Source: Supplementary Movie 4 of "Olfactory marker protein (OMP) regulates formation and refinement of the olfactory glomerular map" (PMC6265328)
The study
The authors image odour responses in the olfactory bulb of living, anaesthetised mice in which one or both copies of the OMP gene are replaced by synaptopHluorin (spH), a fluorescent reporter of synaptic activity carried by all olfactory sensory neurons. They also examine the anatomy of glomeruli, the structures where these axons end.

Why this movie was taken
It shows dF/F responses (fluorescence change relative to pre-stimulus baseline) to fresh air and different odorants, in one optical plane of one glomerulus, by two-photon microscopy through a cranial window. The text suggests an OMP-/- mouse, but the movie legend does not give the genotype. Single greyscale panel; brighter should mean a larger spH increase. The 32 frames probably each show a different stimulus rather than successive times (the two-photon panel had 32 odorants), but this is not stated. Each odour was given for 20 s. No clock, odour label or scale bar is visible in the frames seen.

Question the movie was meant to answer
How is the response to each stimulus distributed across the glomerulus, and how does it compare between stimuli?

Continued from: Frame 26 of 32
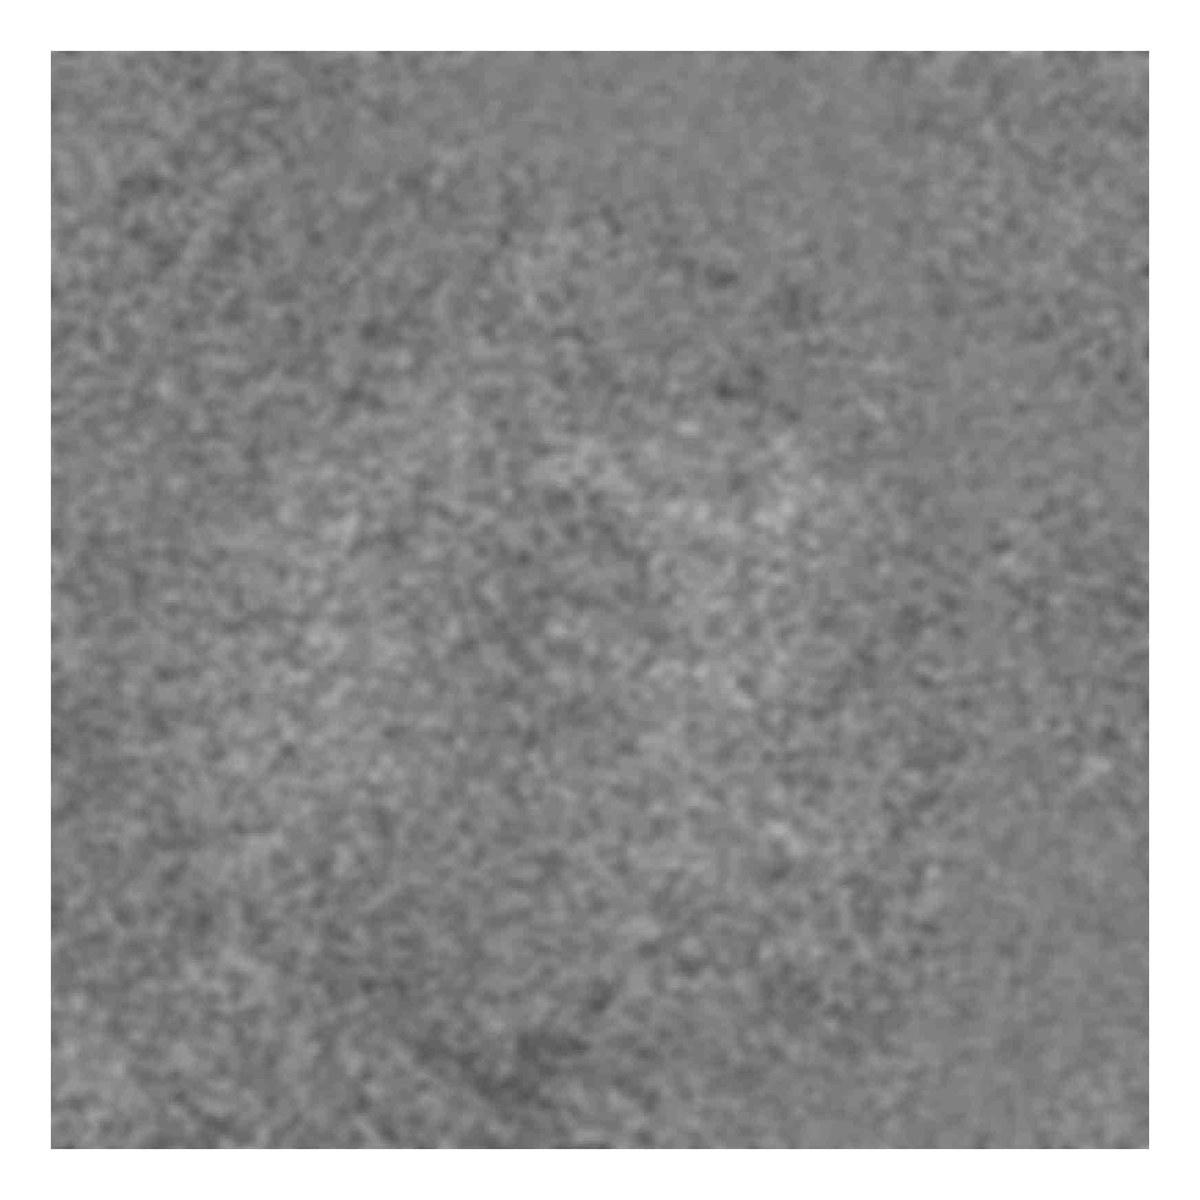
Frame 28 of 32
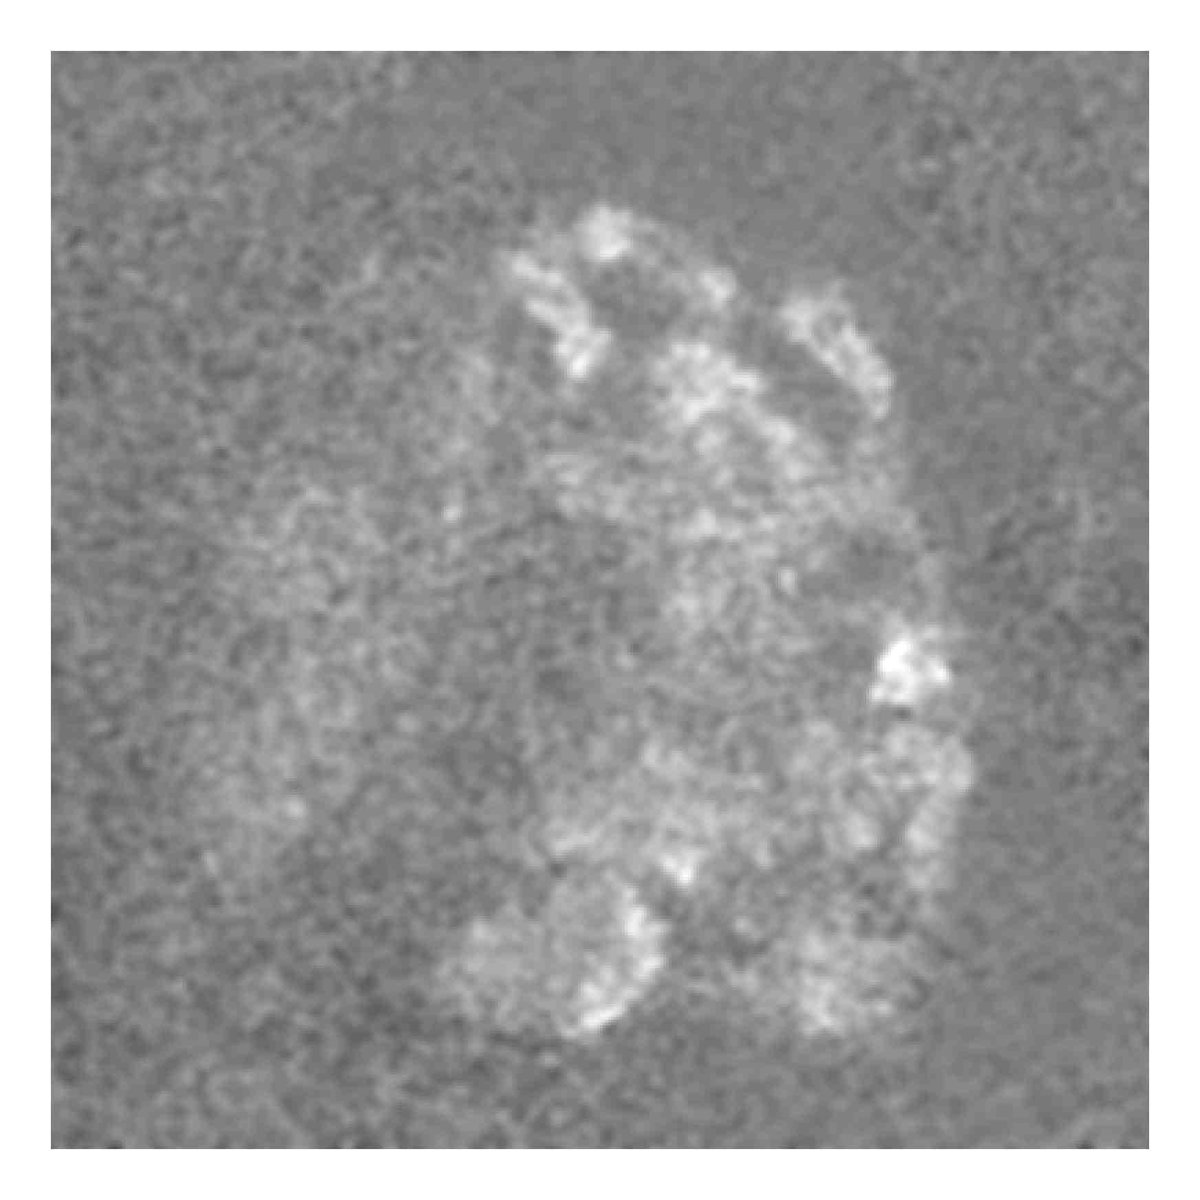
This stimulus drives release mainly from the rim-preferring axons, with weaker release from the flank domain and its partner. SpH rises sharply in separate bundles at the upper margin, in a compact bundle on the side and in patches at the base, while the enclosed flank territory and the area across the neuropil brighten softly. This closely repeats frame 22, at a similar depth, so the odour probably engages the same receptors in similar proportion.

The preceding stimulus left the glomerulus nearly silent, apart from a faint lift in the upper flank and partner patch. Frame 26 showed a similar pairing, which makes weak release from that population, perhaps airflow-driven or spontaneous, more plausible than grain alone.

The core between flank and partner stays near baseline and shows no dip. Strong rim release thus leaves the core's terminals where they were, in line with the view that frame 25's dip came from movement and not from inhibition by active neighbours. The rounded basal patch is brightest along one edge, perhaps where releasing axons are denser.

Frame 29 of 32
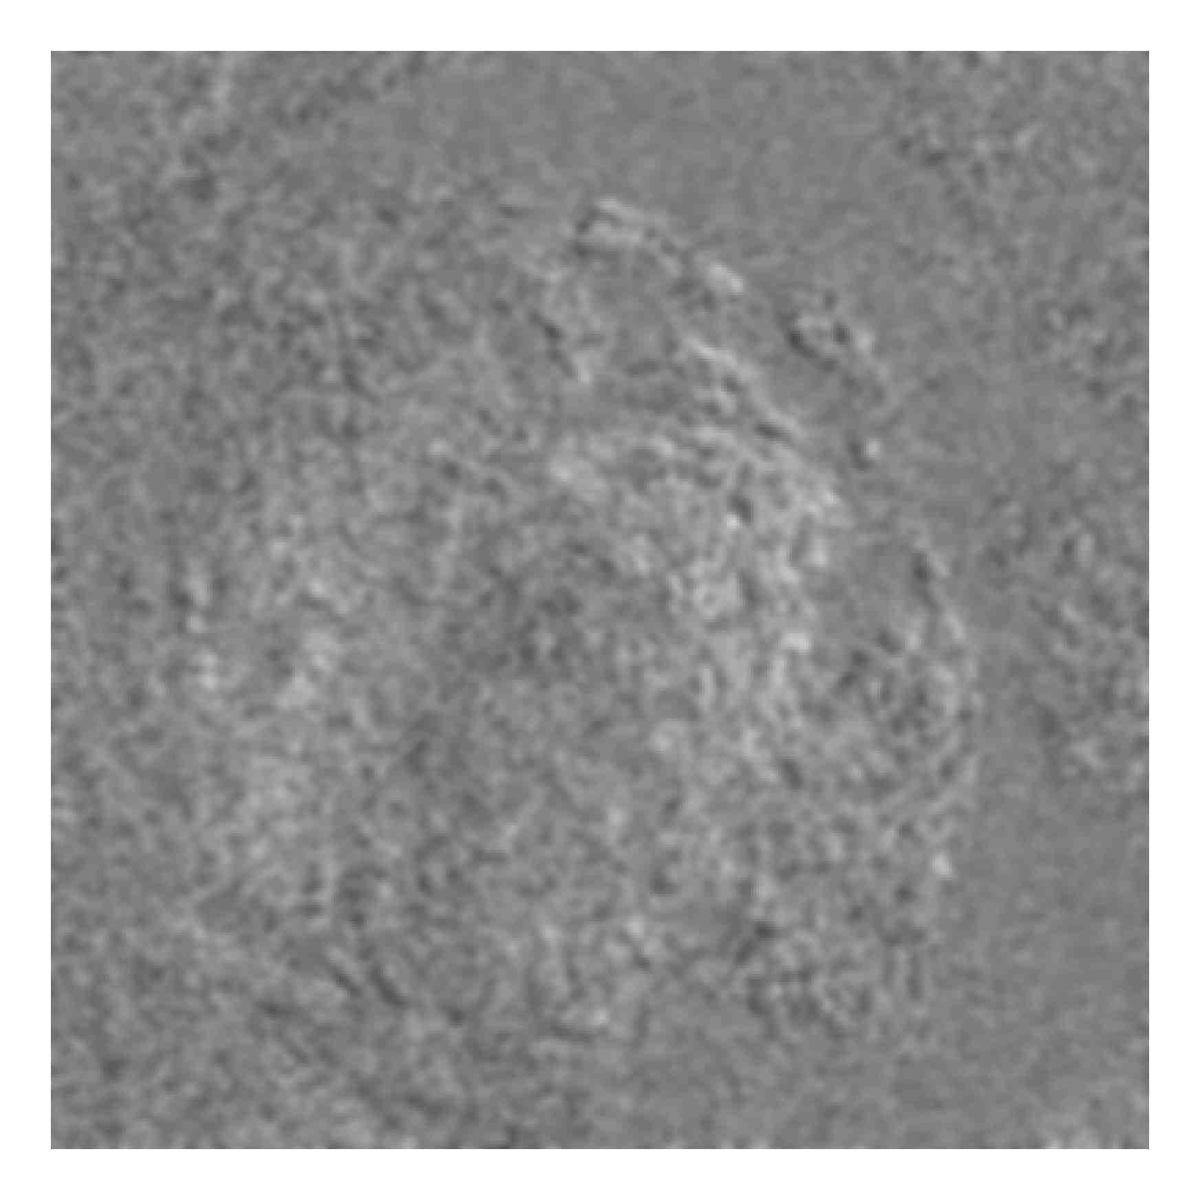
This stimulus appears to evoke only weak release, mainly from the flank axons and their partner patch across the neuropil, while the rim-preferring axons largely drop out. SpH is slightly and diffusely raised in those two territories. The rim bundles that were bright in frame 28 keep only a slight net lift, broken into paired bright and dark edges; such edges indicate tissue movement, so I would not read rim release with confidence. The soft flank lift therefore does not need a bright rim beside it, so scattered light from the rim is a poor explanation for the similar lift in frames 22 and 28.

With frames 26 and 27, this is another faint response in the same two partners, somewhat clearer here. A low-affinity odour or airflow-driven firing could produce it; without stimulus labels I cannot separate them.

The core between the partners stays at the level it has in silent trials. It looks dark only beside the two raised domains, so I see no suppression there.

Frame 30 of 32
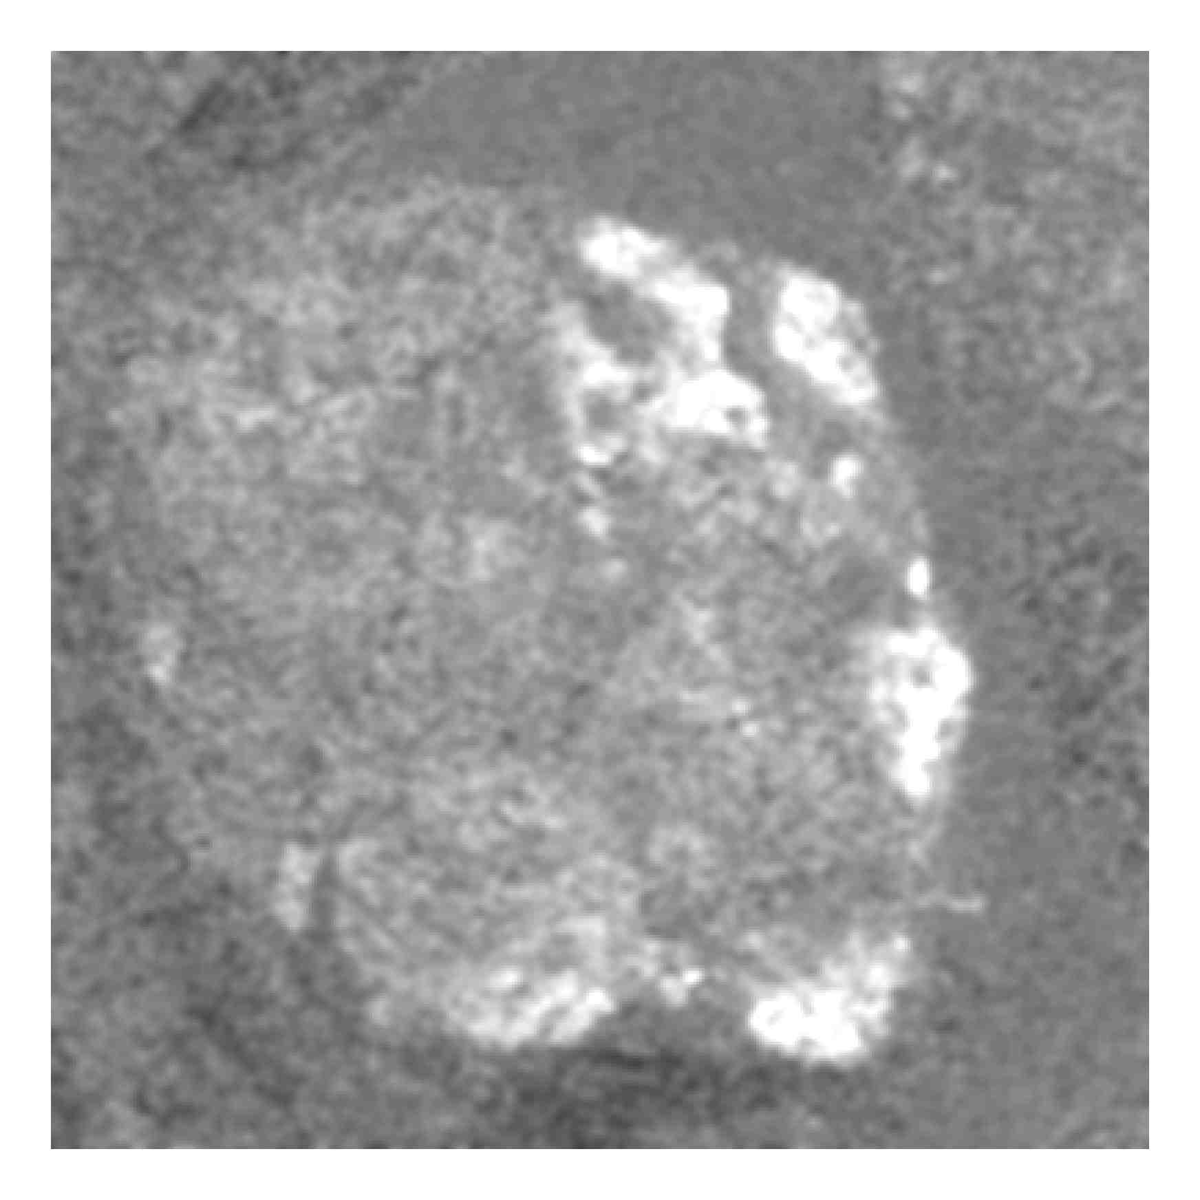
This stimulus strongly recruits the rim-preferring axons without singling out the flank population, unlike frame 29's faint flank and partner response. SpH rises sharply in the perforated rim cluster, the compact bundle beside it, the side patch and the basal patches, closely repeating frames 3 and 19. The plane is probably back near their depth, so the return of these outlines fits one rim population cut at different levels.

A weak, diffuse lift spans the interior at a similar height in flank, partner, core and the opposite shoulder; sparse release or out-of-focus signal could cause it. Frames 22 and 28 differed: there flank and partner rose while the core rose little or not at all, so that pairing probably reflects their own tuning and not light scattered from the rim. The core shows no dip, which again argues that rim release does not suppress it. The dark band below the base runs beside the bright nerve bundle and is probably movement.

Spots on the opposite margin coincide with the compact islands that were brightest in frame 11, so stray bundles of the shoulder-core population probably release weakly too. A beaded strand trailing from the rim cluster and a thin filament crossing into the border zone are probably single axons or fine bundles.

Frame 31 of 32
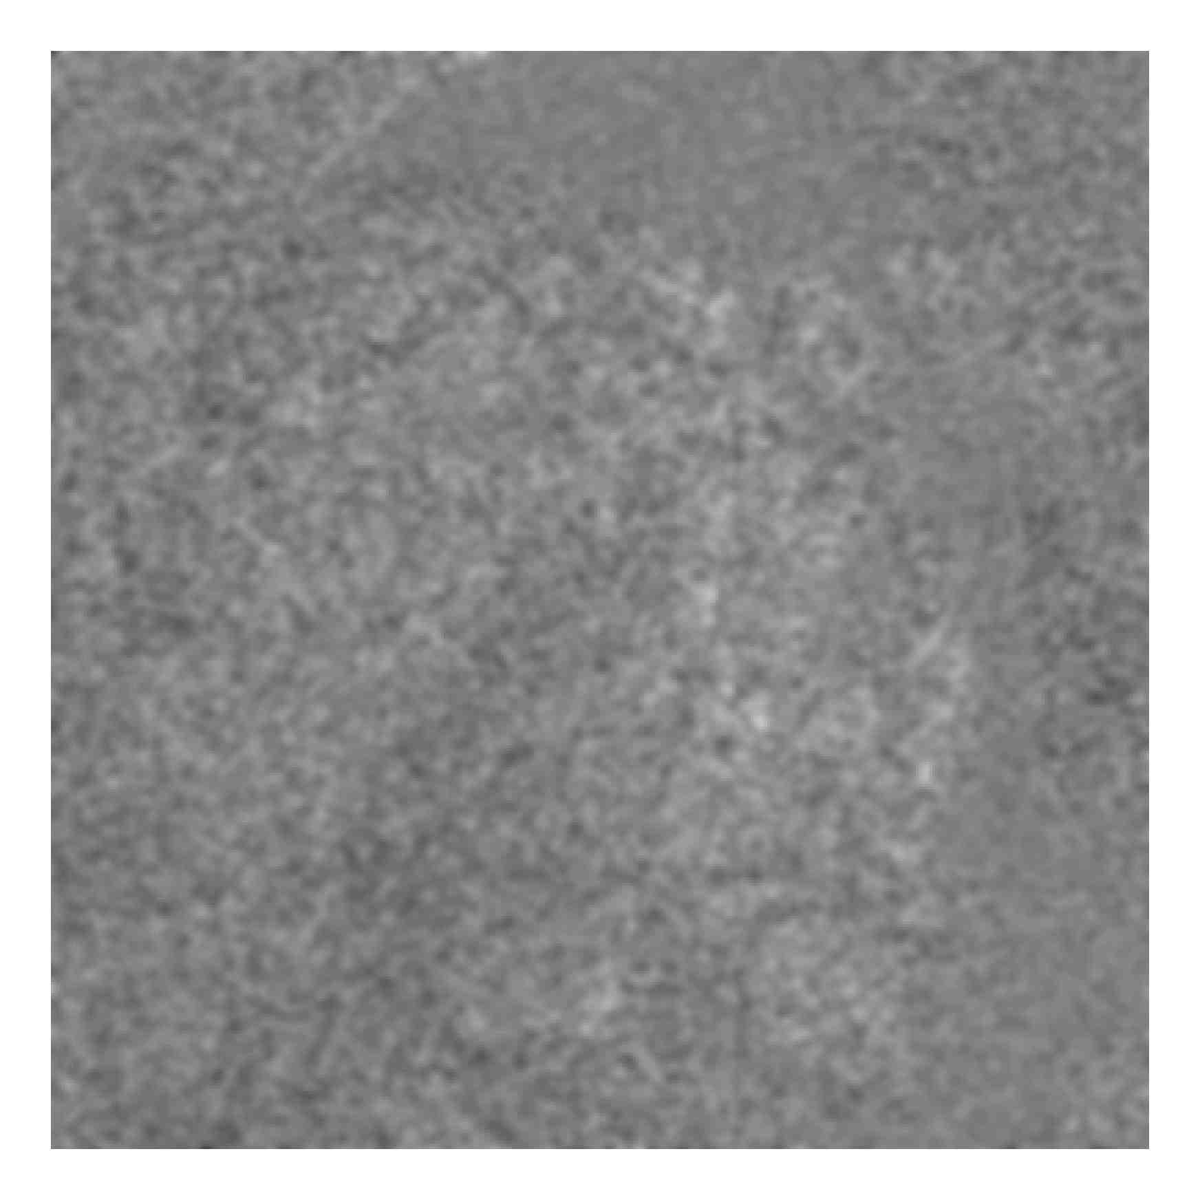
This stimulus evokes at most very weak release. SpH is back near baseline in the rim cluster, the compact bundle beside it, and the side and basal patches that were so bright in frame 30. Fresh air or an odour poorly matched to these receptors would explain it. No dip traces the rim bundles, so if the order is sequential, their vesicles had largely reacidified before this baseline was taken.

A very faint lift remains in the flank territory and, about equally, along the side margin and at the base, where rim axons end. It keeps the outlines of those domains, so low-level release from flank and rim together is possible, as in a much weaker frame 20. The partner patch rises less, so this is weaker evidence for the flank-partner pairing than frame 29. Part of the core looks marginally dim without strong activity in any neighbouring domain, so such slight dimness cannot by itself be taken as odour-driven inhibition.

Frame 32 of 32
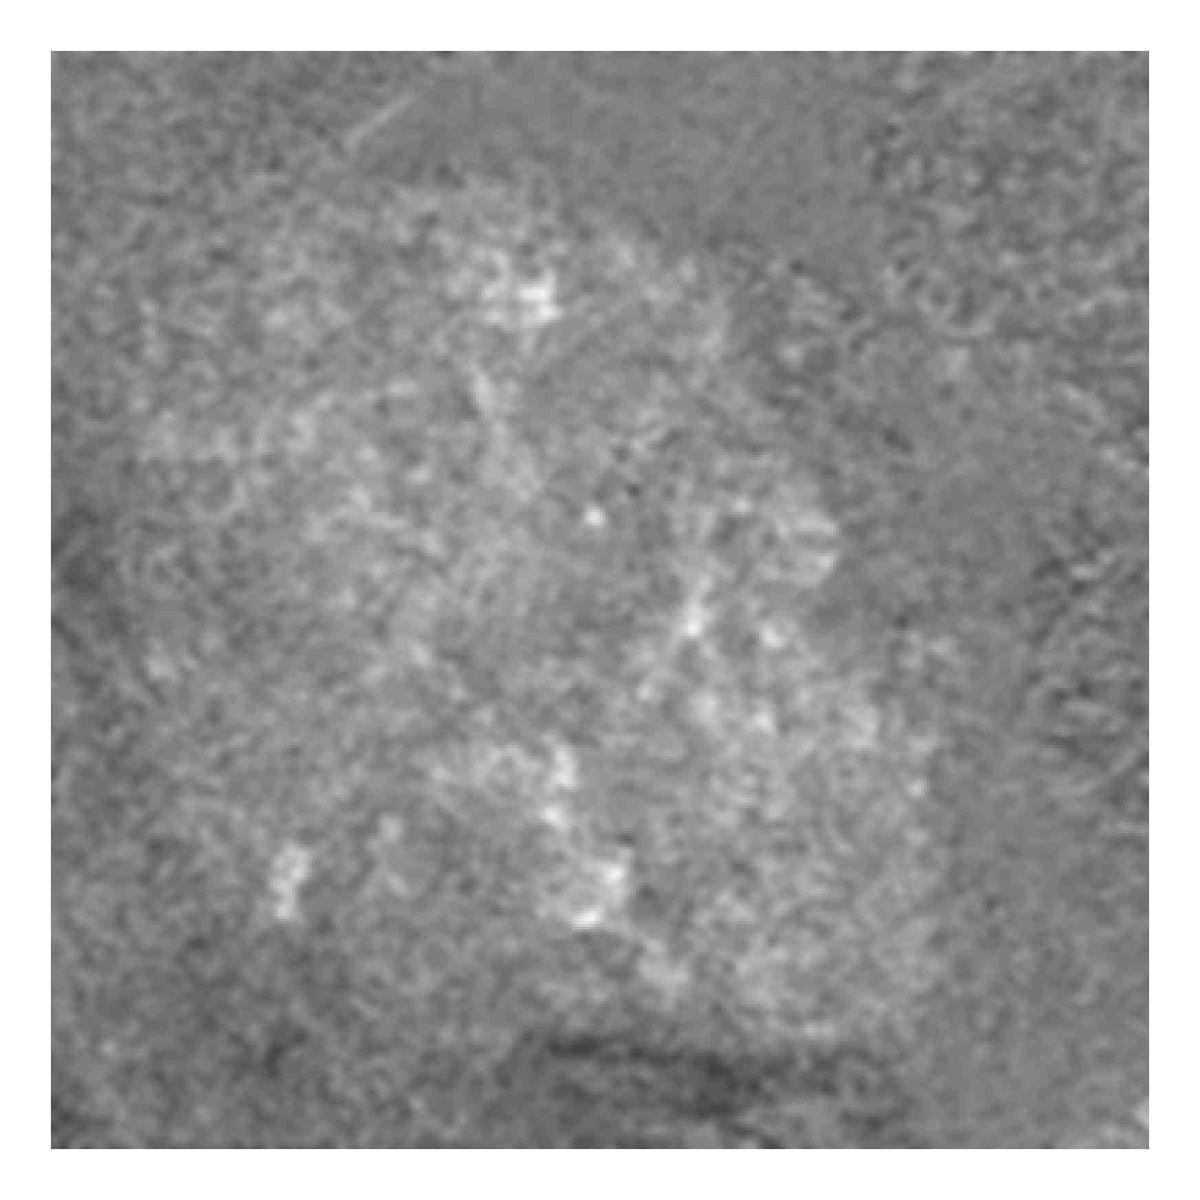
This stimulus recruits small, scattered groups of sensory axons across the glomerulus rather than one whole compartment. SpH rises clearly in a few compact bundles in shoulder-core territory, in an isolated bundle to the side, and in spots along a fine strand in flank territory. All were near baseline in frame 31. The side bundle is one of the compact islands that was far brighter with the shoulder-core population in frame 11; its counterpart outside the shoulder stays dim now. A single spot inward of the rim cluster belongs to the beaded strand that released with the rim in frames 3, 19 and 30, yet the rim itself is nearly quiet. A weak, diffuse lift also fills much of the interior and stops at the border zone, so a change affecting the whole image is unlikely. The odour may weakly engage several populations, or sparse axons with yet another preference, though out-of-focus release could add to the haze. The dark band below the base lies beside the bright nerve bundle and is probably movement.

Across the movie, recurring and partly reversing maps show that this glomerulus does not answer odours as a single unit, even allowing for drift of the imaging plane. Axons with different receptors remain the likely explanation, but receptors are unlabelled, and without a control glomerulus the movie cannot attribute this to OMP loss.

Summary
Olfactory sensory axons release glutamate in glomeruli, and spH brightens when their vesicles fuse, so each dF/F map shows net sensory release. Frames probably represent separate stimuli, so frame numbers serve as labels rather than elapsed time. Several stimuli drew no clear response (frames 1, 9, 12, 13, 15, 21), as expected for fresh air or ineffective odours. Others drove release from recurring axon groups: a flank domain with a partner patch across the neuropil (2, 5, 10, 16; very faintly 4, 26, 27, 29), a shoulder-core group (8, 11, 14) and rim bundles (3, 19, 30, and at a deeper level 22-24 and 28). Flank and rim released together in varying proportions (20, 22, 25), and frame 32 showed scattered bundles over a diffuse lift. The likeliest cause is axons with different receptors sorting into compartments of one glomerulus, although neither receptors nor genotype is shown. The dark band below the base appears in strong and nearly silent frames alike and runs beside a bright nerve bundle, which favours movement over reduced release.

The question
The movie answers clearly that responses are unevenly distributed and that their layout changes with the stimulus. Frames 2 and 3 activate nearly complementary domains; frame 11 engages shoulder and core, whereas frame 19 engages mainly the rim. Frames 24 and 25, at nearly the same depth, reverse the flank-rim balance, which one uniformly tuned population with fixed local sensitivity cannot easily explain. Repeated layouts (8, 11, 14; 3, 19, 30) indicate stable domains. The comparison of odours is only partial: stimuli are unlabelled, the brightest responses look clipped, and the plane drifts. Against the resting z-stack, frames 22-29 lie some 20-30 slices deeper than the earliest ones, roughly a tenth of the glomerulus's depth, and this changes the outlines of the rim bundles. A second glomerulus in a companion movie shows a similar stimulus-dependent mosaic, but without a control this cannot show that OMP loss causes the patchiness.

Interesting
1. Flank and partner show a very faint lift for several stimuli that drive little else (4, 26, 27, 29). Their receptor may be weakly activated by many odours, or by airflow, which drives some sensory axons in other work (PMC13116878). Confidence is moderate for the lift, low for its cause. Labelled fresh-air trials and graded airflow would test it. By contrast, the partial shoulder and core dip in frame 25 is shared by nerve bundles and follows the resting depth gradient, so movement explains it better than presynaptic inhibition.

2. Tiny release sites recur outside the main domains and do not always follow their usual group. A spot inward of the rim cluster brightens with the rim (3, 19, 20, 30) but also in frame 32, when the rim is nearly quiet. Two compact islands release with the shoulder-core group in frame 11, yet only one is bright in frame 32. Stray axons may keep their own tuning, though depth drift could alter what is sampled. Confidence is moderate for recurrence, low for receptor identity. Single-axon tracing with receptor labelling would test it.

3. The flank domain and partner patch repeatedly release together across quieter core. One population may split into separate compartments, or the two may join outside this plane. Confidence is moderate for shared tuning, low for shared identity. Volumetric imaging and receptor labelling would decide; recording mitral cells would show whether they combine the compartments.

